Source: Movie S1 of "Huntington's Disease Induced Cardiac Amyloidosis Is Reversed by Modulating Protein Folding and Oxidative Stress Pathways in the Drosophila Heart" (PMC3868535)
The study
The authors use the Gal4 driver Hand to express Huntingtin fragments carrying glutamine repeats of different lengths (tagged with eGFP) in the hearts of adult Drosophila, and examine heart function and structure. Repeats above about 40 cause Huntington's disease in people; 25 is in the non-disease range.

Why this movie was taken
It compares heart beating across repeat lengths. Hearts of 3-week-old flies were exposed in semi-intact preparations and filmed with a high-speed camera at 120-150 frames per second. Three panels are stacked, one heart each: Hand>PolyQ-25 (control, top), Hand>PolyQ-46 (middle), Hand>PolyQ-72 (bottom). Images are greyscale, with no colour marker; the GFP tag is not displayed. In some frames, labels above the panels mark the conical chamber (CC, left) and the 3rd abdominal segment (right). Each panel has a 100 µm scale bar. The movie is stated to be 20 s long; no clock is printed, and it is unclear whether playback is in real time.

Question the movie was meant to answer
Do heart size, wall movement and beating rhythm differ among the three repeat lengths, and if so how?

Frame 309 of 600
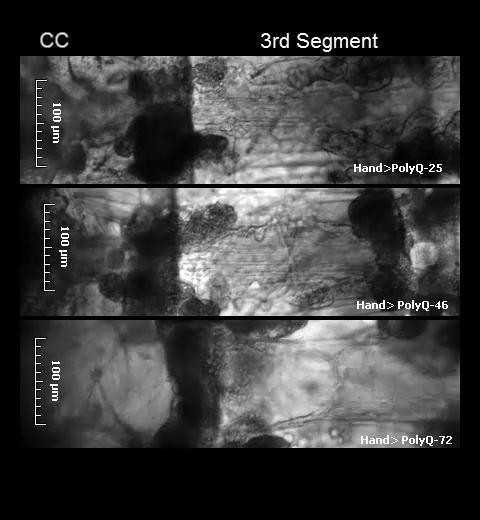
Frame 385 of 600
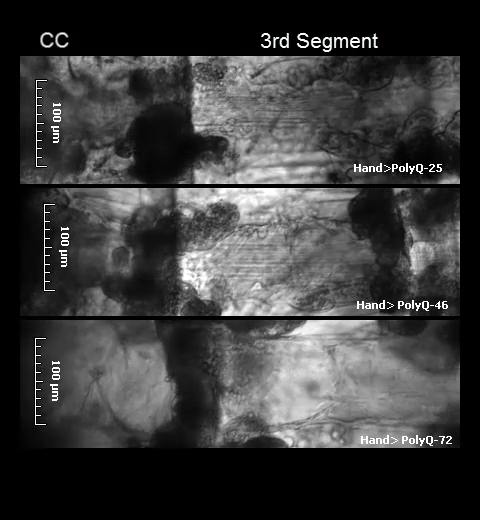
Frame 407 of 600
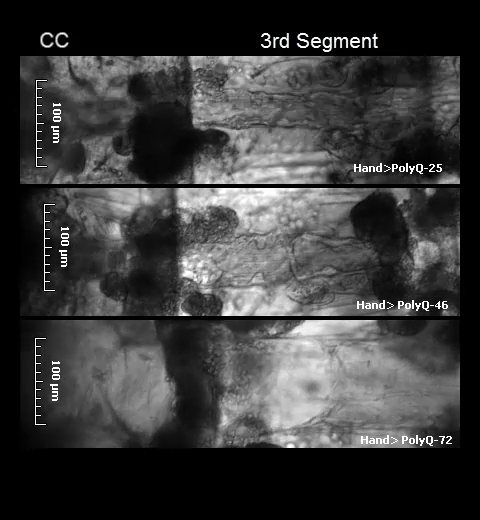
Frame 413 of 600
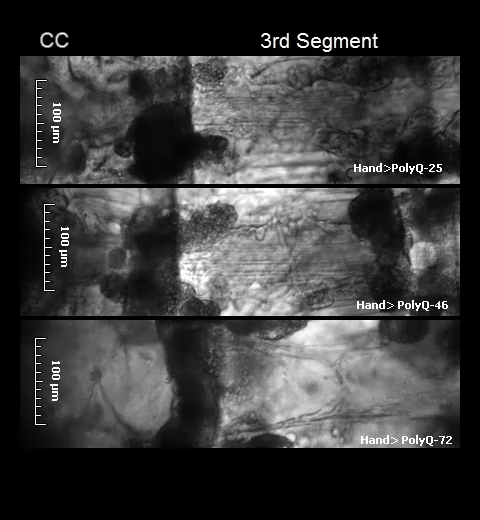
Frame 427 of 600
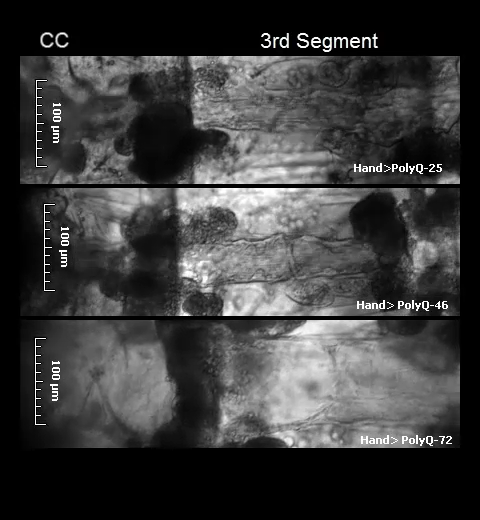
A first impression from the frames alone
The long arrest has its own resting posture, absent from other long rests and gone after one beat. Seen: during the roughly 78-frame gap, the PolyQ-46 heart does not simply hold its usual relaxed shape. By frames 342-359 the granular chamber cell sits in a clearer position with a bright surround. By 376-393 the large granular cell has extended slightly and oblique strands show over the lengthwise fibres. By frame 411, just after one squeeze, the usual resting appearance is back. The later rests of about 43 and 36 frames (for example 513 and 564) keep the usual appearance. The posture is therefore unlikely to be explained only by time since the last beat. Inference: a second process may accompany or trigger the arrest, such as a slow change in tone of the ventral longitudinal or alary muscles, a neural or hormonal pause if nerves are intact, or overfilling that only a beat can clear. A stage or focus shift is less likely because other tissue in the panel looks stable.

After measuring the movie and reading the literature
Slow relaxation and stretching during a heart pause
In its longest pause one PolyQ-46 fly heart drifted into an unusual resting shape, but most of this is a slow outward movement seen in all its other long rests and carried further; the part peculiar to this pause, a slowly relaxing front chamber, began with the beat before it, and there is only one such event.

What could not be tested comes first. The pause happens once, in one heart; no other movie offers a second whole-heart pause of this length, and no nerve, muscle, calcium or voltage record exists here. Causes below are inferred.

The PolyQ-46 heart stops for 78 frames between the beats at 327 and 405; its next longest rest is 43. The first reader was right that it does not simply hold its usual relaxed shape. The granular cell beside the tube moves about 2 pixels along and 1 pixel outward, and one beat resets it. Upper-right tissue outside the heart moves at most 0.16 pixel.

The claim that other long rests lack this posture fails. The same cell creeps in the same direction in 12 of 12 rests of at least 20 frames, and its final position follows rest length even without the long one (Spearman 0.84, n=12). At 38 frames it has moved 1.09 pixels in the pause and 0.69 in the 43-frame rest. The stills compared earlier were not at matched times.

A difference remains. After about 28 frames the pause runs ahead and accelerates before levelling off. Simple passive creep should slow down, yet 3 of the 4 longest rests rise above their early straight line. An added active pull is therefore not excluded; I give mainly passive stretch plus a slow chamber about 0.5.

The chamber's unusual position is peculiar to this pause, 1 of 8 rests at 20 frames, but it begins with the preceding beat. That beat ends a six-beat fast run. It has the deepest chamber closure of 26 beats, and the chamber edge needs 13 frames for 80% recovery against 3-8. Tube duration is normal, though tube displacement is also the largest of 26, and lumen half-width is not distinctive. Closure is deeper after short intervals (rho -0.49), so the fast run may explain its strength.

It is tempting to say that the slow beat caused the pause. The other beats do not support this: closure does not predict the next rest (rho 0.03, n=24), and delayed recovery goes with shorter rests (rho -0.62, n=21), partly by truncation. I keep that reading at 0.1.

The source paper reports arrhythmia, asystole and chamber defects, but the text and Figures 1, 2, 3, 6 and 9 show neither resting creep nor this beat. Slow relaxation with asystole in the conical chamber is known from ageing flies (PMC4087024). This is one modest case of a known kind.

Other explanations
(a) Active tone change in alary or ventral longitudinal muscle: for, late acceleration in 3 of 4 long rests and moving strands at upper left (+1.3 px); against, movement starts the same way in all rests and stops at a plateau; no muscle test possible; about 0.3. (b) Neural or hormonal pause: semi-intact hearts are described as denervated (PMC5459509); untested here; about 0.05. (c) Focus, stage shift or codec as main cause: outside tissue moves <=0.16 px, but compression shapes fine steps; about 0.1. (d) Overfilling as trigger of the pause: the stretch develops after the pause has begun, so it can hardly start it; about 0.05. Separate questions, not exclusive: (e) overdrive suppression, the pause following from the fast run: plausible, one case; a three-beat run (104-123) was followed by 18 frames and pairs by 20-43 frames. (f) Reversal of beat direction: onset order is unchanged within 0-2 frames, too coarse to be firm.

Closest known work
Nearest: PMC4087024 (passages opened): ageing slows calcium decay and relaxation and increases ectopic beats and asystoles in the semi-intact conical chamber; same region and combination, but averages in ageing flies. Left as new: one PolyQ-46 pause in which slow chamber recovery precedes the rest, and the creep of resting position with rest length. PMC3868535 (opened): same hearts, longer intervals, no posture analysis. PMC5362267 (passages opened): age-related diastolic dysfunction, occasional pauses at end-diastolic diameter. PMC5459509 (passages opened): repolarisation mutants with prolonged or multi-peak action potentials; possible mechanism, other genotype. PMC7324573 (abstract only): optogenetic arrest, which could test the creep.

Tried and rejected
Whole-panel drift (upper-right outside tissue still). Exactly repeated or spliced frames in the pause (none). Beat reversal (order unchanged within 0-2 frames). Short intervals alone as the cause of slow recovery: second beats of earlier pairs recover 80% in 5-8 frames. Closure or recovery as a general predictor of the following rest: failed. The granular body as a pause marker: also in two other rests. Fixed patches under overlays: discarded. Lumen half-width as evidence of prolongation: not distinctive. A chamber-only strong beat: not kept, since tube shift was also highest. Earlier statement that runs of 2-4 beats preceded rests of 18-43 frames: corrected to one run of three and several pairs.

